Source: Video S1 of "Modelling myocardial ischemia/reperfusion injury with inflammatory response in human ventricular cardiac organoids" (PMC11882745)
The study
The authors grow self-organizing cardiac organoids from human pluripotent stem cells, comparing activation of retinoic acid signalling (with retinoic acid, RA) with its inhibition (with BMS493). They later use organoids to model ischemia/reperfusion injury by hypoxia followed by reoxygenation.

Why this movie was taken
It belongs to the basic description of organoids made with the earlier, RA-containing protocol. It shows one RA-treated organoid, with no hypoxia and no added immune cells. The line is probably the human induced pluripotent stem cell line ZB11AOF, but the caption does not say. The text cites the movie when discussing Day 8 of differentiation; the exact day of filming is not stated. The view is a single bright-field panel with no fluorescent marker, so light and dark reflect only how much light passes through the tissue. The lower edge of the organoid is cut off by the frame. No clock or scale bar is visible in the frames supplied, and frame interval and playback speed are not given.

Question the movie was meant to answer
Does the organoid show any activity of its own during the recording, and if so, of what kind, where and with what timing?

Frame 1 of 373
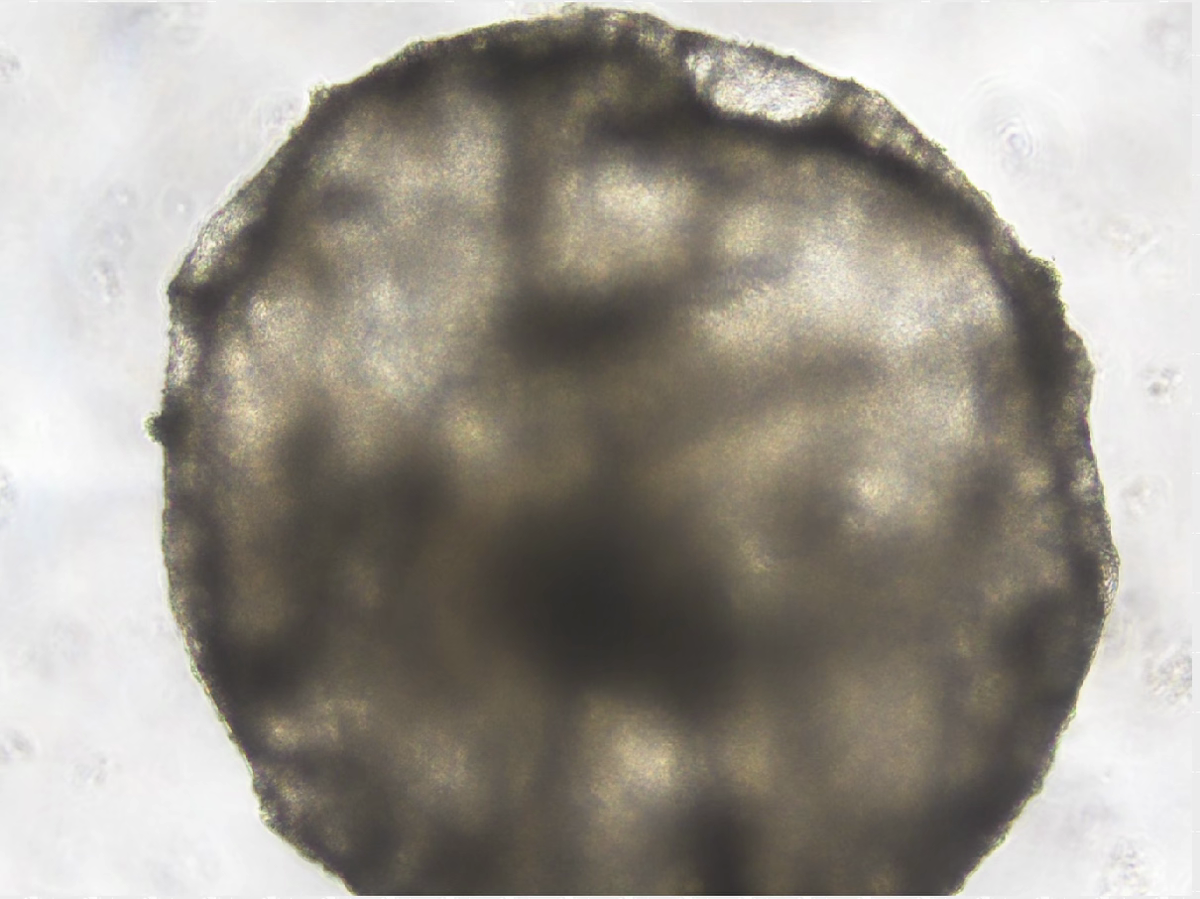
This is a self-organized cardiac organoid, grown from human pluripotent stem cells whose mesoderm was exposed to retinoic acid, a signal that in other work steers cardiac progenitors toward atrial fates. It probably contains cardiomyocytes along with other cell types, though bright-field cannot tell them apart. The tissue has built a continuous outer wall around an uneven interior: thick or densely packed tissue blocks light in the rim, in crossing bands and in a large deep mass, while paler regions between them are thinner tissue or, probably, fluid-filled cavities. The clearest candidate is the sharply bounded pale pocket just beneath the upper wall.

In young human cardiomyocytes generally, pacemaker currents and calcium release from internal stores depolarize the membrane spontaneously. Calcium entry then triggers sarcomere shortening, and gap junctions pass the excitation to neighbours, so a connected tissue can beat as one without nerves. The recording asks whether this organoid does so, in which parts, and how regularly, with no hypoxia or immune cells added.

At this moment the organoid is rounded and cohesive, its border intact apart from small cell clumps, such as one protruding from the side wall. A single frame cannot say whether the tissue is contracted or relaxed, so this shape serves only as the reference for any later movement.

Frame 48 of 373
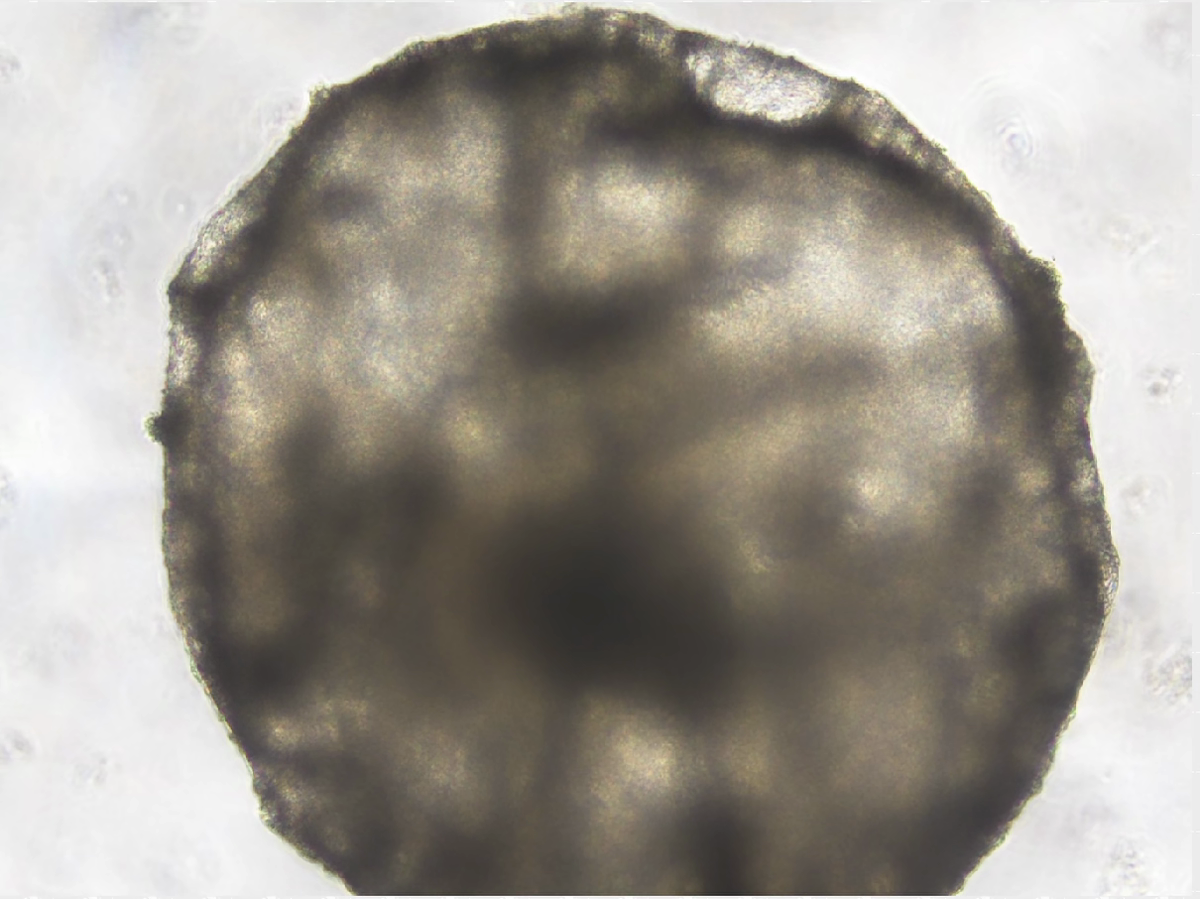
The organoid shows no contraction in this stretch: its outer wall, the pale pocket beneath it, the crossing bands and the deep dense mass all keep their shape and position, and the small clump on the side wall stays put. If cardiomyocytes were shortening together, they would pull the wall inward or shift the bands relative to one another, and neither shows in any frame of the interval.

The tissue is therefore probably at rest. In young human cardiomyocytes generally, this would be the interval between beats, when calcium has been pumped back into stores or out of the cell and the membrane is drifting slowly toward threshold. A quiet stretch fits a slow or intermittent pacemaker, but equally a tissue that does not beat at all. Contraction too weak to move thick tissue would also go unseen. The reference shape can now be read, provisionally, as the resting shape.

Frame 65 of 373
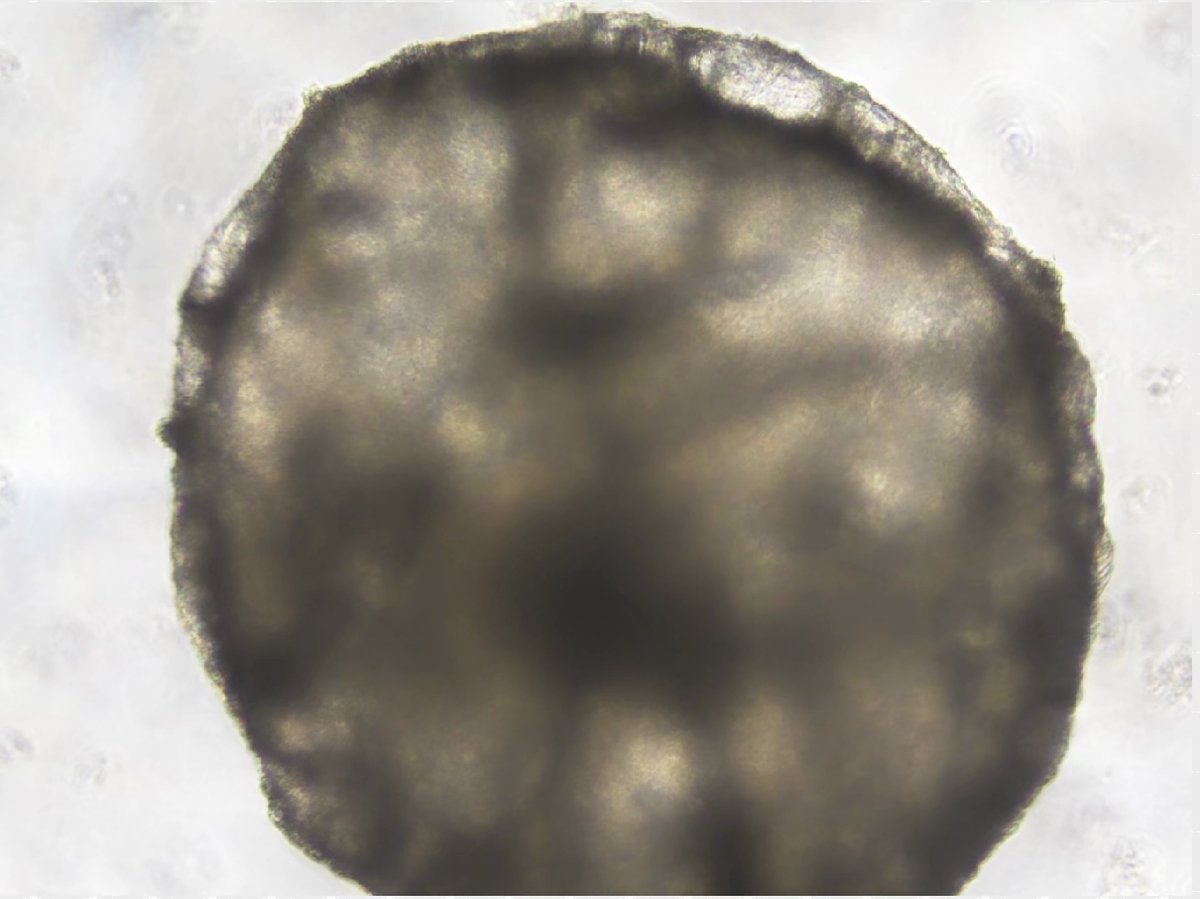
The organoid contracts on its own, and the movement begins on one side. It holds its resting shape until frame 58. From frame 59 the far wall, opposite the clump, pulls inward for about four frames, by a little under 2% of the organoid's width, while the clump-bearing wall stays put or bulges out very slightly. Only from about frame 63 does the clump-bearing wall draw inward, and as it does the far wall already starts moving back out. Debris in the medium stays still, so this is tissue shortening rather than drift.

Because the first movement is confined to the far wall and nearby tissue, cardiomyocytes there probably shorten first, through calcium release acting on sarcomeres, and the slight bulge opposite is probably passive. The clump side may follow because excitation spreads through gap junctions, but bright-field shows movement, not excitation, so the pacemaker itself is not located. The deep mass is carried toward the far side by somewhat less than the clump-bearing wall moves.

Beside the pale pocket, the dense inner layer pulls away from the outer edge, widening the pale strip between them, and the pocket is distorted. My guess is that the inner layer is contractile and the outer covering follows passively, although tilting of the wall could contribute.

The earlier quiet stretch was therefore rest in a beating tissue. Relaxation and rhythm remain to be seen.

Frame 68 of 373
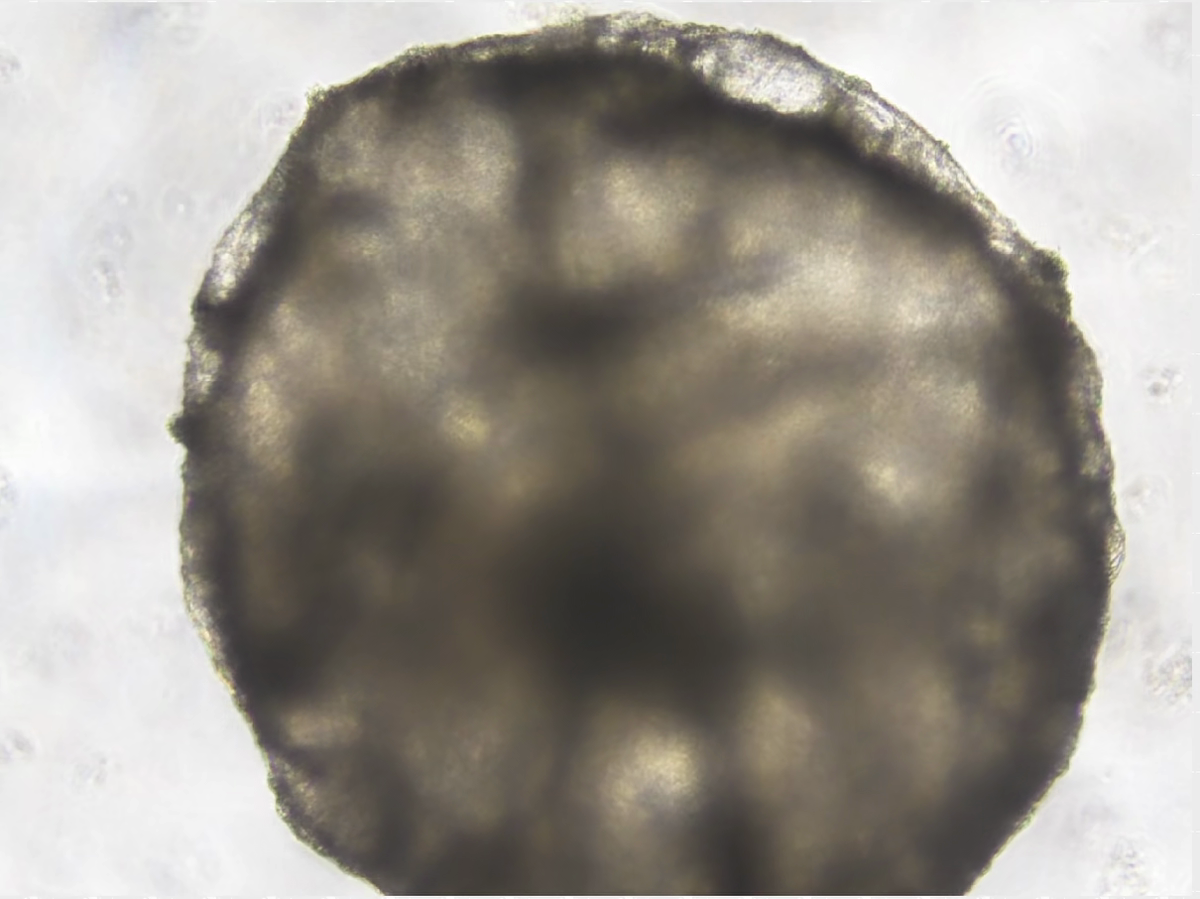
The organoid is still contracting on its clump-bearing side, but it no longer narrows. That wall keeps moving inward, while the opposite wall moves outward by about the same amount, so the width hardly changes and the debris outside stays still. The far wall, which had pulled in first, has returned to its resting position and slightly past it, so its outward movement is no longer just relaxation. The deep mass and the lower interior move the same way as the walls, by roughly half as much.

The two sides therefore appear out of step. Cardiomyocytes near the clump are probably still shortening while those of the far wall relax as calcium is cleared and the wall is pushed or stretched outward. Slow or uneven conduction from the far side could produce such a lag. The beat also shifts or tips the organoid toward the far side, since the interior is carried along, and the two effects probably combine.

Beside the pale pocket the inner layer stays apart from its covering. The clump-bearing wall has not yet returned toward rest, so the beat is not visibly complete.

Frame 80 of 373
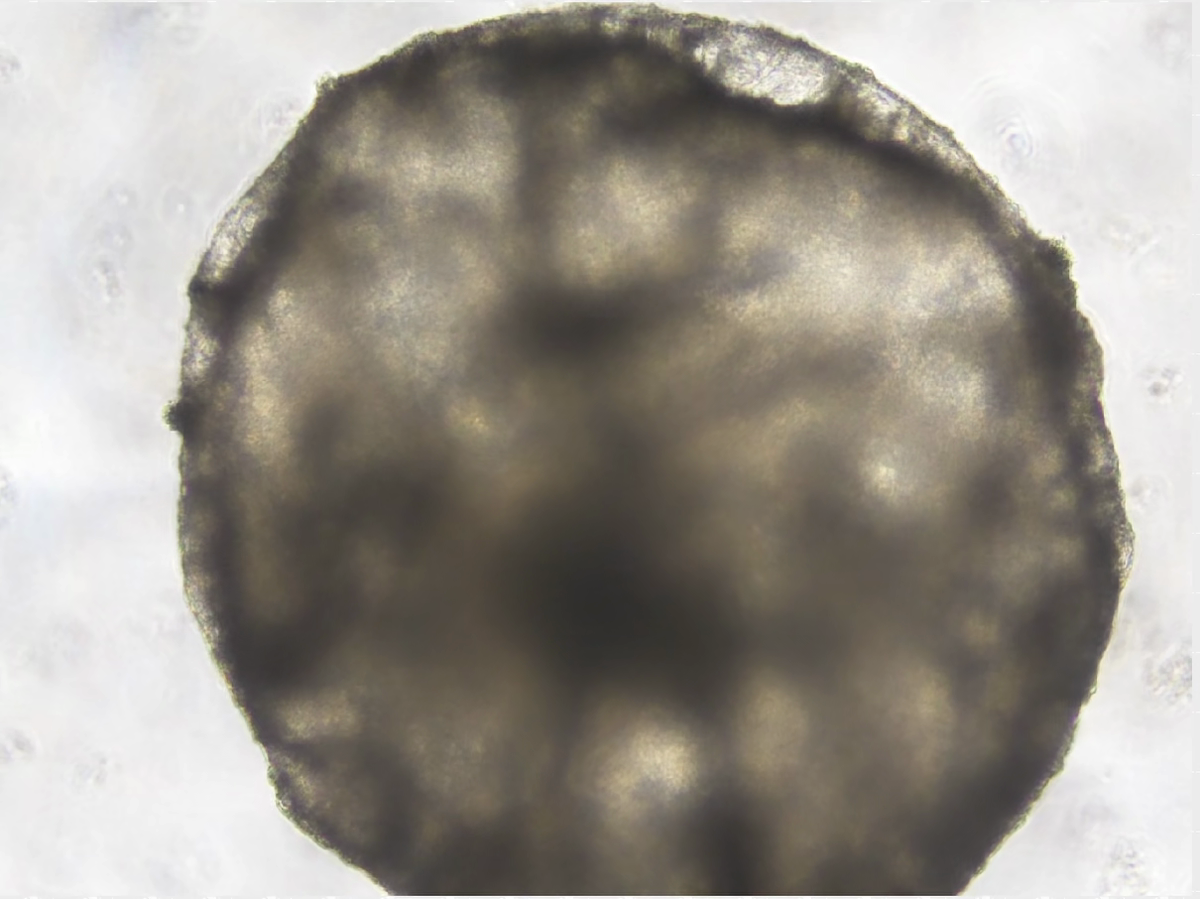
The organoid passes its greatest deformation and begins to relax. The clump-bearing wall is drawn in further until about frame 73, then reverses and moves outward through the second half, so the organoid ends wider. The far wall moves outward mostly in the first half and nearly stops, well beyond its resting position. The upper edge, dipped at the start, rises past its resting level. The far wall and upper edge are thus displaced, not simply relaxed: the clump side's shortening has probably pushed the organoid over, and the deep mass stays shifted the same way until it starts back with the clump-bearing wall.

The inner layer beside the pale pocket settles back toward the outer covering and narrows the pale strip between them, so the separation was reversible deformation from the beat rather than damage.

In cardiomyocytes generally, calcium is pumped back into stores and exchanged out of the cell, crossbridges detach, and elastic tissue restores its length. Immature stores would make this slow, which may explain why recovery takes more frames than the inward pull did.

The later return of the clump-bearing wall fits sides that are out of step, with rocking added. No second contraction appears yet, so the rhythm is still unknown.

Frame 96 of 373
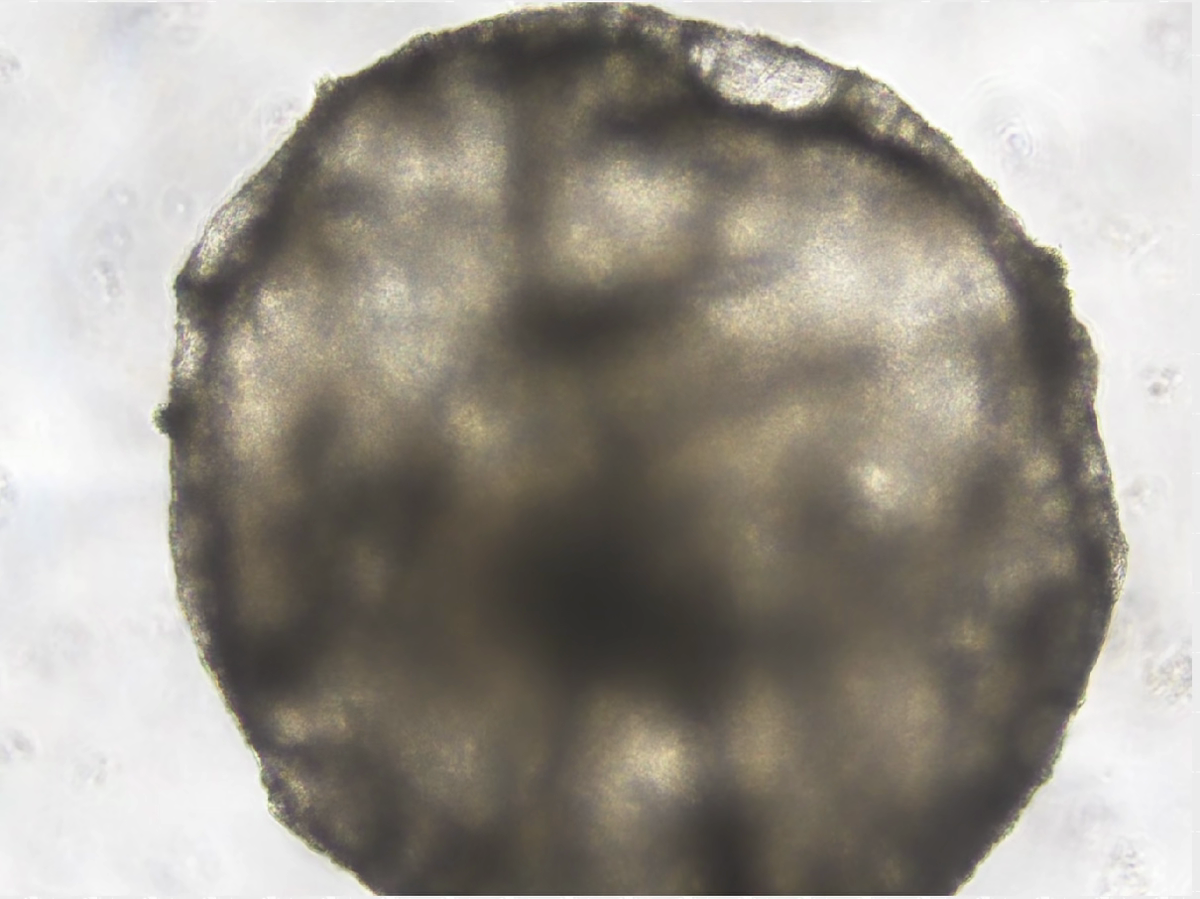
The organoid passes from fast relaxation into a slow tail. The clump-bearing wall keeps moving outward, mostly in the first half of the interval, then creeps, as expected when few crossbridges remain attached and mainly elastic recoil of tissue and matrix restores length. In cardiomyocytes generally, calcium by then is approaching its diastolic level.

The far wall moves back inward meanwhile, by less than the clump-bearing wall gains, so the organoid still widens a little overall. Because the far wall had overshot its resting position, this inward movement is a return toward rest rather than new tension. The upper edge likewise reaches its highest point, above its resting level, near frame 87 and then begins to come down. The deep mass travels back toward the clump side too, by about half as far as the clump-bearing wall. Much of this is therefore a loosely held organoid settling back after the beat pushed it over, on top of tissue near the clump regaining length.

No second quick inward pull appears, so the pause after this beat is long relative to the contraction, and regularity remains untested.

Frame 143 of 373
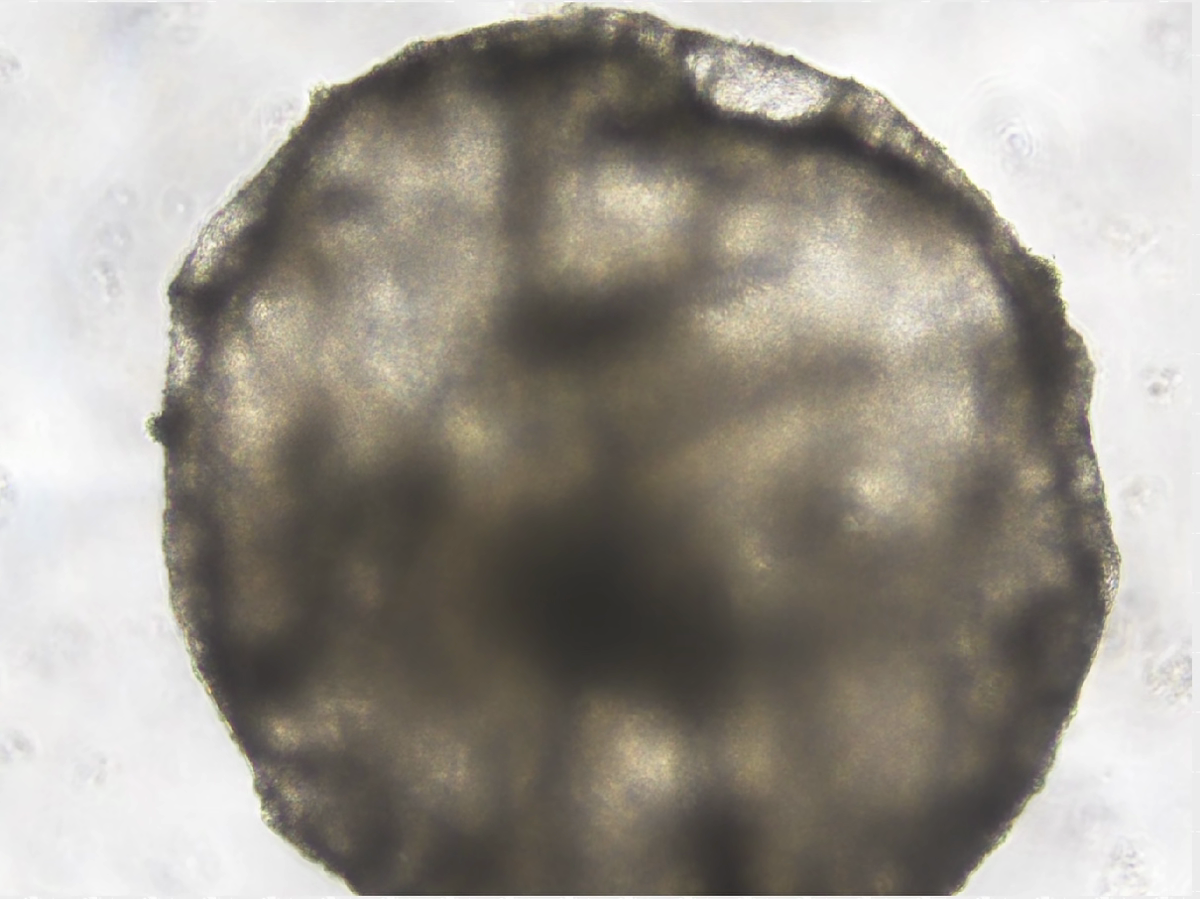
The organoid is settling back between beats. It slides slowly as a whole, toward the side bearing the clump and slightly away from its upper edge, slowing gradually but still creeping at the end, when it is almost back at its resting position. Both side walls move the same way by about the same distance, so the width holds, and the crossing bands and, as far as its blurred edges show, the deep mass travel with them. Cardiomyocyte shortening would have drawn the walls together, so this is probably a loosely held organoid returning after the beat pushed it sideways.

The opposed wall movements just after the contraction therefore include a displacement of the whole organoid, added to the far wall's earlier start. Settling takes far longer than the beat that caused it, which points to weak restoring forces such as gravity, viscous medium or slow recoil of matrix.

No second inward pull appears. The pacemaker is thus slow or intermittent, perhaps because its cells depolarize slowly toward threshold, and one beat cannot show regularity.

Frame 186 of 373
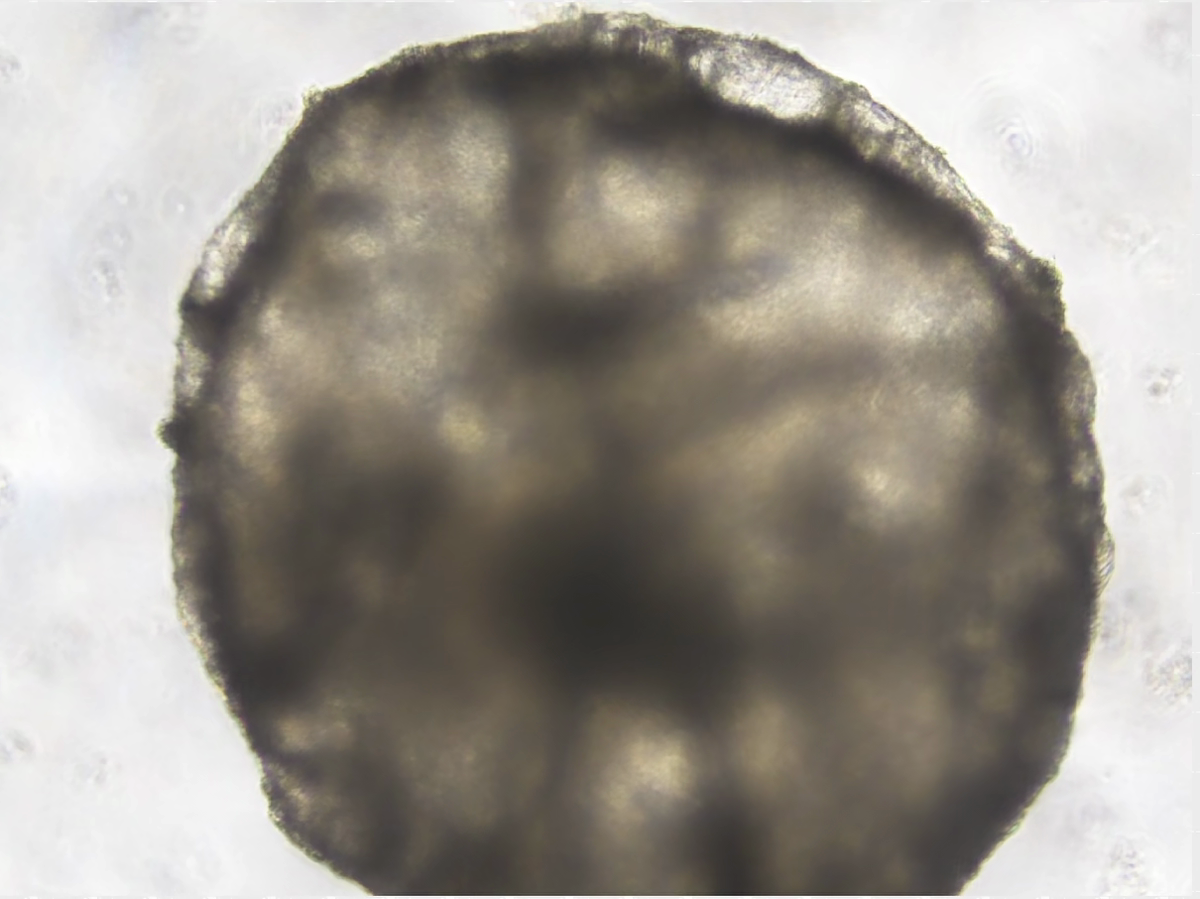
The organoid beats a second time, and again the far wall leads. The tissue finishes settling, then rests until frame 179. From frame 180 the far wall pulls inward for about four frames while the clump-bearing wall stays put or bulges out very slightly; then the clump-bearing wall is drawn in and the far wall starts back outward. By frame 186 both walls stand inward of rest by similar amounts, the upper edge has dipped, and the deep mass has been carried toward the far side by a smaller amount. Debris in the medium stays put.

The same side leading twice suggests that shortening starts in or near the far wall and reaches the clump side later, probably by conduction through coupled cardiomyocytes, although movement is only an indirect report of excitation.

The dense inner layer beside the pale pocket again draws away from the outer covering, widening the pale strip and distorting the pocket. Its recurrence at the same site supports a contractile inner layer with a more passive covering, though tilting could still contribute.

The long quiet interval was therefore a pause in repeated spontaneous beating, its cells probably depolarizing slowly to threshold. Onsets are about 121 frames apart; without a frame rate this gives no beats per minute, and one interval cannot establish regularity.

